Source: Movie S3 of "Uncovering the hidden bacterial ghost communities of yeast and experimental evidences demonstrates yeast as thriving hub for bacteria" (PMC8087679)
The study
The authors ask whether bacteria are associated with yeast cultures considered axenic. They use 16S rRNA gene sequencing, staining, fluorescence in situ hybridisation, cultivation and co-culture, with Candida tropicalis strain JY101 as the model yeast.

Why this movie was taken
It belongs to the co-culture (infection) experiments, in which C. tropicalis was grown with fluorescent bacteria at room temperature in Yeast Carbon Base medium without an added nitrogen source, and checked periodically by confocal microscopy. Here the bacterium is Pseudomonas stutzeri JC703 carrying a plasmid that constitutively expresses mCherry, so red reports the tagged bacteria. The yeast carries no stated fluorescent label; the grey image appears to be transmitted light. Single panel, live time series, Zeiss LSM 880, 63x objective (total magnification 630x). Scale bar 5 µm. The frame interval, total duration and time since mixing are not stated.

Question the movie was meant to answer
Where is the red signal relative to the yeast cells, and do its position and shape change over time?

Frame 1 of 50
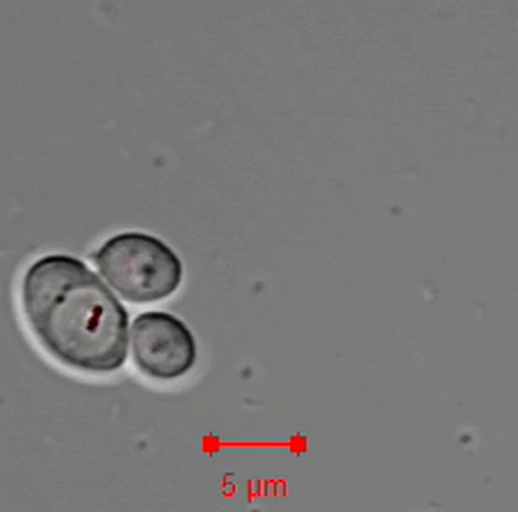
The yeast C. tropicalis is a budding, walled eukaryote with no known phagocytic machinery, and its rigid wall should keep a bacterium out, although other work reports viable Helicobacter pylori moving inside Candida vacuoles (PMC9139145). Much of a well-grown or nutrient-limited yeast cell is taken up by the vacuole, an acidic, hydrolase-rich compartment that degrades and stores material. Here nitrogen-poor medium probably favours such large vacuoles. The experiment asks whether P. stutzeri, a motile rod making mCherry constitutively, ends up associated with or inside these cells.

Three yeasts touch one another, possibly a mother with daughters, though no bud neck is clear. The largest, about 7 µm long, holds a smooth, pale, round compartment about 4 µm wide, most likely its vacuole, which pushes the granular cytoplasm and its dark granules (perhaps lipid droplets) toward the periphery. Within the vacuole's outline lies an mCherry-positive, optically dense body about 1.5 µm long with two lobes, the size of a short rod or a pair of cells, perhaps dividing. The large yeast's cytoplasm is almost signal-free. The small yeast with dark granules has a faint, diffuse patch, and the smallest yeast a vague dark patch with weak signal; both could be autofluorescence or out-of-focus light.

One optical plane cannot exclude a bacterium lying on the yeast's surface, nor can a still show viability. If the body is free in vacuolar fluid, it should tumble yet stay within the vacuole's boundary.

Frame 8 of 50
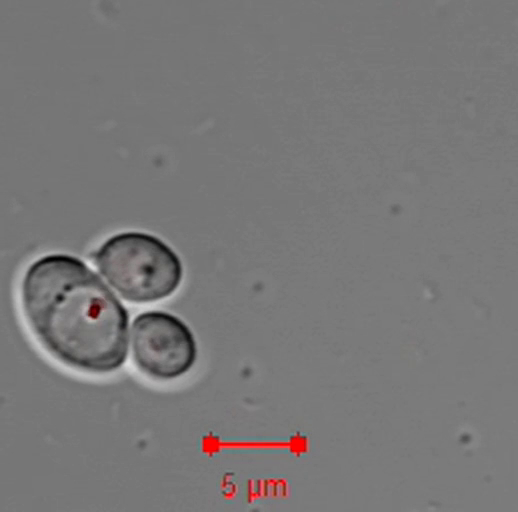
The mCherry-positive body is loose and tumbles in the large yeast's vacuole, as predicted for a particle suspended in thin fluid. It swings from one diagonal to the other, slides about 0.8 µm along the side facing the smallest yeast, comes back, and ends about 0.6 µm from its start toward the small yeast with dark granules, with no steady direction. Meanwhile the yeast and the dark granules in its cytoplasm hold their places, so the whole cell is not drifting, and the body never crosses the vacuole's outline. A bacterium outside would not be expected to respect that boundary, though one plane still cannot exclude it.

In the second view a pale gap parts the two lobes, but it has closed in the next, so it does not mark division. The body's shortening, now to a compact block with a blurred end, is probably the rod tipping out of the focal plane; its two-lobed length returned after an earlier shortening. Brownian motion could suffice, so swimming and viability remain unproven. Movement and density do not identify the body either: in the paper's Movie S1, whose caption mentions no added bacteria, C. tropicalis vacuoles also hold dense, tumbling bodies. The mCherry signal travelling with this one is what favours a tagged bacterium.

In the smallest yeast, the weak signal is briefly a separate dark speck toward the large yeast.

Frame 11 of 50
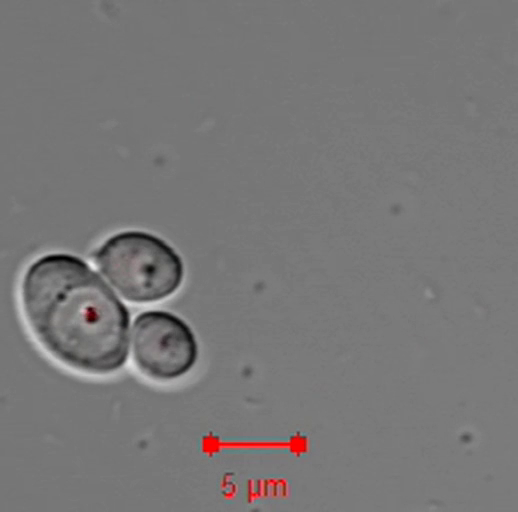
The mCherry-positive body keeps turning in all directions inside the large yeast's vacuole, as a short rod in thin fluid would. It lies lengthwise at about 1.5 µm, then fades to a blurred streak pointing toward the smaller yeasts. It ends as a dense spot about 1 µm across near the vacuole's middle, probably a rod seen nearly end-on. Because the signal recovers at once, the fading is better explained by the body leaving focus or moving during the scan than by lysis or digestion. The signal still says little about viability, since mCherry stays fluorescent in acid (pKa below 4.5) and resists degradation in lysosomes (PMC6032295), so it would probably outlast its cell in a vacuole.

In the smallest yeast, the weak signal gathers on a compact dark spot that shifts and changes outline. This could be a second bacterium mostly out of focus, an untagged body like those moving in the vacuoles of Movie S1, or a mobile, autofluorescent granule; its faintness leaves that open.

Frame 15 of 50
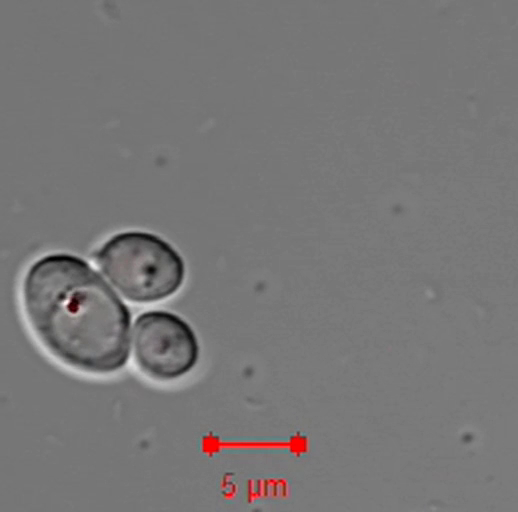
The mCherry-positive body drifts about 1 µm from mid-vacuole to the margin beside the dark cytoplasmic granules. It then stays at that edge, still turning, which tests the boundary more directly than before. It reaches the edge as a two-lobed rod, swings crosswise as a faint streak and ends as a dense block with a dimmer arm. The body does not clearly enter the granular cytoplasm, and the granules hold their places, as expected if the vacuolar membrane confines it. Continued turning argues against firm attachment; its stay there could be chance, slower diffusion near a surface or weak, transient contact.

The bent final outline could be two joined cells tilted differently or one rod moving during the scan, so it does not show division.

In the smaller yeast nearest the vacuole, weak signal briefly appears as two separate specks, then as one, then fades. Several small mobile granules now seem as plausible as a second bacterium.

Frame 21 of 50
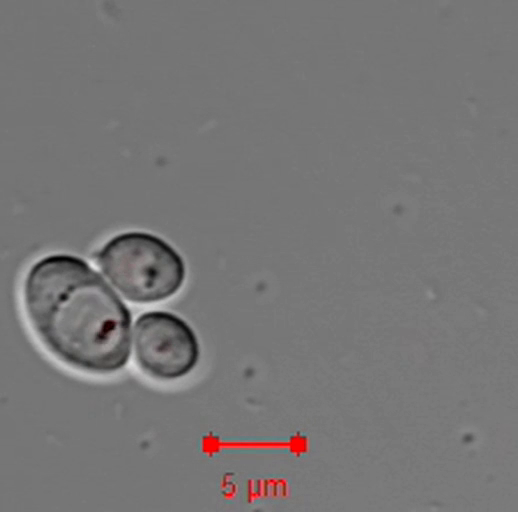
The mCherry-positive body leaves the vacuole edge beside the dark granules and crosses the large yeast's vacuole, ending about 2.5 µm away near the side facing the smallest yeast. Its release shows that the stay at the edge was temporary, which weakens the idea of attachment. It moves slowly inward, makes its largest step (about 1.5 µm) midway, then turns near the far margin. Uneven steps and repeated turning fit Brownian motion in thin fluid; without a frame interval, swimming cannot be ruled out. The granules stay behind in line, so they belong to the cytoplasm, and the body again stays within the vacuole's outline.

It blurs, fades to a faint forked streak, then regains its two-lobed form, so tilt, focus or motion during scanning still explains these changes better than digestion or division.

In the smallest yeast, the weak signal condenses to a spot, splits into specks, then becomes a short streak. The other small yeast's dark granules carry no clear signal, so density alone does not produce it; a second bacterium or autofluorescent material remains possible.

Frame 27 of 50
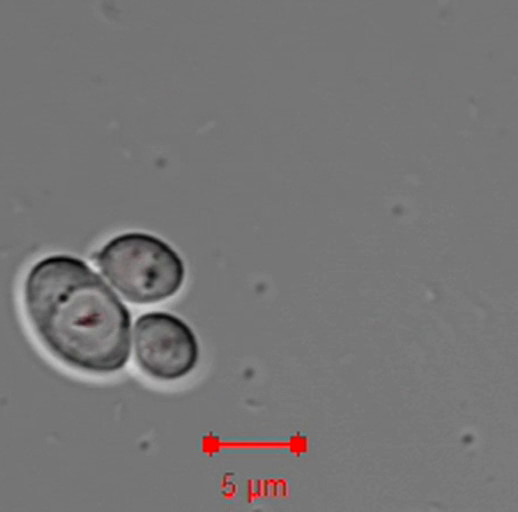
The mCherry-positive body lingers near the side of the large yeast's vacuole facing the smallest yeast, then moves about 1 µm back to mid-vacuole in one step. This second stay at an edge that ends in release again points to confinement without firm attachment. While there it keeps turning: its two-lobed outline swings upright, then bends near the end of the vacuole farthest from the dark granules, where one lobe blurs while the other stays strongly labelled. It then lies as a thin diagonal pair with a pale gap, which is bridged again in the next view as a clear dumb-bell, before the body blurs into a streak. The recurring two lobes probably reflect a lasting feature, such as paired or constricted cells. Because the gap closes, it is better explained by focus than by division. Passive tumbling still suffices.

In the smallest yeast, the streak gathers into a compact spot, then dims to diffuse signal as a separate speck briefly appears toward the large yeast. This fits small mobile granules or a body leaving focus. The other small yeast also has a faint patch of signal away from its dark granules, so weak signal alone probably should not be counted as bacteria.

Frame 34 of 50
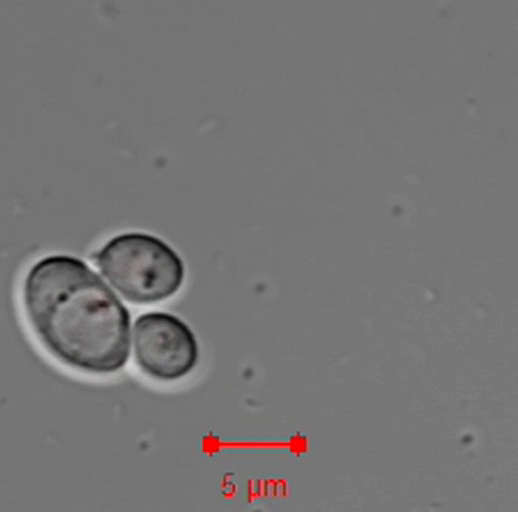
The large yeast's vacuole still behaves as a closed fluid compartment. Its mCherry-positive body turns in mid-vacuole, then moves to the margin facing the small yeast with dark granules, steps about 1 µm back inward and ends near that margin again. This is a different stretch of boundary from the earlier stays, so the body has now approached several sides of the vacuole and has not clearly passed into the cytoplasm at any of them. The quick reversal favours random motion with brief contacts over attachment or directed travel, though swimming remains possible.

The rod returns to its sharp two-lobed form, blurs, shortens, lengthens again and ends dim, with signal stronger in the outer lobe. Tilt or movement during imaging explains this better than fading of one cell. With the body at the edge, mid-vacuole is left clear, so no second dense body is evident in this plane.

In the smallest yeast, diffuse signal again gathers into a faint spot, still not identifiable as a bacterium.

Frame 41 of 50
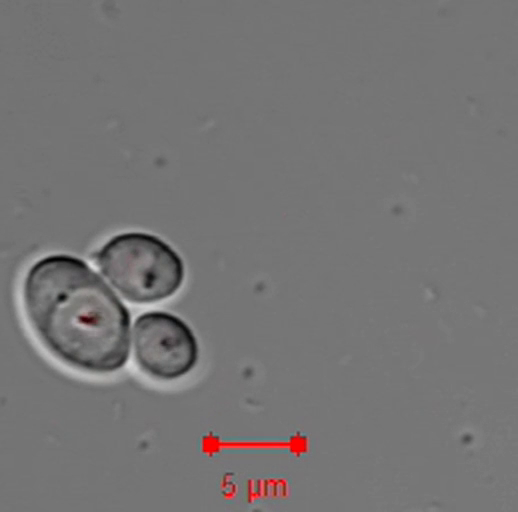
The large yeast's vacuole keeps its mCherry-positive body confined but mobile: the body leaves the margin facing the yeast with dark granules and ends about 1 µm away in mid-vacuole. It first stays near that edge, fading to a streak, then condenses into an intensely labelled spot just under 1 µm across. Next it moves about 0.9 µm along the boundary, reaching the stretch beside the large yeast's own dark granules as a short rod without clearly entering the cytoplasm. It blurs into a faint arc, steps about 1 µm toward the smallest yeast's side, and returns to the middle as a sharp wedge with a dimmer arm. A rod turning nearly end-on would produce the spot, because its length then stacks along the light path. The strong late signal argues against progressive loss of mCherry by lysis or bleaching, but still does not prove viability. Another release from an edge, after movement along it, again suits Brownian tumbling without firm attachment.

In the smallest yeast, a compact dark spot with weak signal disappears, returns, splits into specks and re-forms. Density and signal often recur together, which suggests mobile particles passing through focus, possibly granules; a second bacterium remains unproven.

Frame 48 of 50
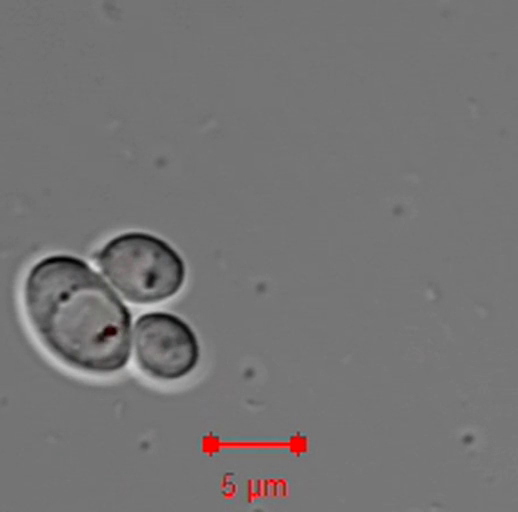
The mCherry-positive body still tumbles freely within the large yeast's vacuole, and its turning outpaces its travel. It shifts about 0.7 µm toward the yeast with dark granules and comes back. Near mid-vacuole it then swings from diagonal to crosswise to upright in successive views, before stepping about 1 µm to the margin facing the smallest yeast. A rod this size in water should reorient widely and diffuse about 1 µm within roughly a second, so thermal motion could explain both. Over the movie so far each step has been slightly more likely to reverse the one before than to continue it, which suits jostling in a confined fluid better than sustained swimming runs. With the frame interval unknown, weak or brief swimming stays possible.

Upright, the body is a dumb-bell about 1.4 µm long with a narrow waist, but its lobes still move together at the margin, so separation is not shown. There the outer lobe is strongly labelled and the inner is dense but dim, probably because tilt takes it out of the thin fluorescence plane. The vacuole's outline remains smooth.

In the smallest yeast, a weakly labelled spot re-forms, then fades, still unidentified.

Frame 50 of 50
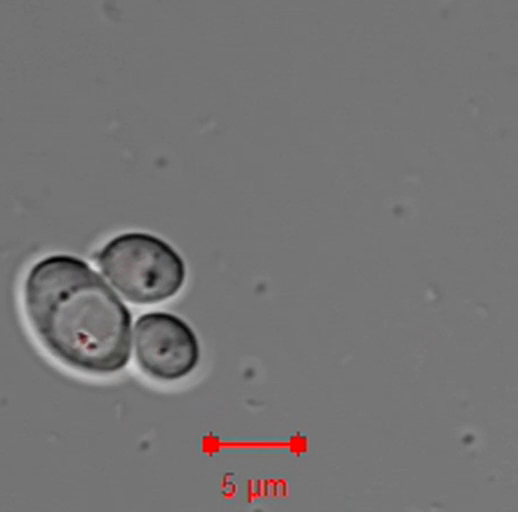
The mCherry-positive body ends the movie still loose inside the large yeast's vacuole. It leaves the margin facing the smallest yeast, blurs into a short crosswise streak, then moves about 1 µm toward the vacuole's outer side, swinging onto the opposite diagonal. This is its first visit to that part of the vacuole, and another release from an edge, which again fits confinement without firm attachment, most simply by Brownian tumbling.

Its two lobes are parted by a pale gap, the clearest so far. Similar gaps appeared early in the movie and near the smallest yeast's side, and both closed in the next view. The lobes' centres lie only about 0.7 µm apart and the whole pair spans about 1.4 µm, as the dumb-bell did, so the lobes have not moved apart. A narrow join between paired cells, lost to focus, tilt or movement during the scan, could explain the gap. Completed division would need the lobes to move independently, and the movie ends before that could be tested.

In the smallest yeast, a dark spot with weak signal re-forms. Overall, the movie supports a tagged bacterium within the vacuole, but does not show how it entered or whether it is alive.

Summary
The large *C. tropicalis* cell has a fluid-filled compartment about 4 µm wide, most likely its vacuole, that confines one mCherry-positive, rod-sized body without visibly fixing it in place. The frame interval is unknown, so times are frame numbers. In frame 1 the body is a two-lobed rod about 1.5 µm long. By frame 8 it is tumbling, and in frame 11 it is nearly end-on. It stays beside the cytoplasmic granules around frame 15, crosses about 2.5 µm by frame 21, and returns to mid-vacuole in frame 27. It visits another margin by frame 34, passes the granule side again in frame 38, is back in the middle at frame 41, and reaches the smallest yeast's side by frame 48. In frame 50 it lies toward the outer side as two labelled lobes. The yeasts and the large cell's main granule barely move meanwhile. Successive steps show no persistent direction (slightly more reverse than continue), and displacement builds up over several frames, as expected of Brownian motion limited by the vacuolar membrane. Sustained swimming is therefore less likely, though not excluded, and entry, growth and completed division were not seen.

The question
The strong mCherry signal stays essentially within the outline of the large yeast's vacuole throughout, and its position and shape both change. Frames 1, 11, 27, 41 and 50 show it as a rod, a spot, a streak, a wedge and a split pair. These changes reverse, so turning, focus and motion during scanning explain them better than growth. Frames 15, 21, 34, 38 and 48 show it near different margins without clearly crossing them. The movie answers the question clearly for position and shape in this plane, but only partly for true internal location, because there is no z-stack. It does not show viability or entry, and the smaller yeasts' weak signal remains unidentified. Movie S1, whose caption mentions no added bacteria, shows dense bodies tumbling in *C. tropicalis* vacuoles too, so mCherry, rather than movement or shape, is what links this body to the added *P. stutzeri*.

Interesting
The smallest yeast repeatedly shows a mobile dark spot with weak signal (frames 10, 18, 23 and 50), and density and signal coincide more often than chance. It could be a second bacterium mostly out of focus, an untagged body like those in Movie S1, or autofluorescent granules; my confidence in any of these is low. Z-stacks, spectral imaging, yeast-only controls and *Pseudomonas*-specific FISH could separate them.

The body's two lobes recur and are parted by a pale gap in frames 2, 25 and 50; the first two gaps closed or were bridged in the next frame, and the pair's span is unchanged. They could be a late-dividing pair, two adhering cells, or one shrunken, plasmolysed cell. I am fairly sure the two-lobed form is real and the gap depends on focus, but unsure of the cause of the lobes. Membrane and DNA dyes with longer, timed imaging would test for separation.

The body sweeps over about two-thirds of the vacuole's area, mostly the half facing the small yeasts, and its mCherry signal shows no downward trend. This suggests that no tight membrane holds it and that degradation is slow or absent over this movie; why it favours one side is unknown. I am moderately sure of the free movement but not of survival, since mCherry tolerates acid and lysosomal proteases (PMC6032295). A vacuolar membrane dye, electron microscopy, an inducible reporter and a killed-bacteria control, with fast tracking for swimming, would test this.

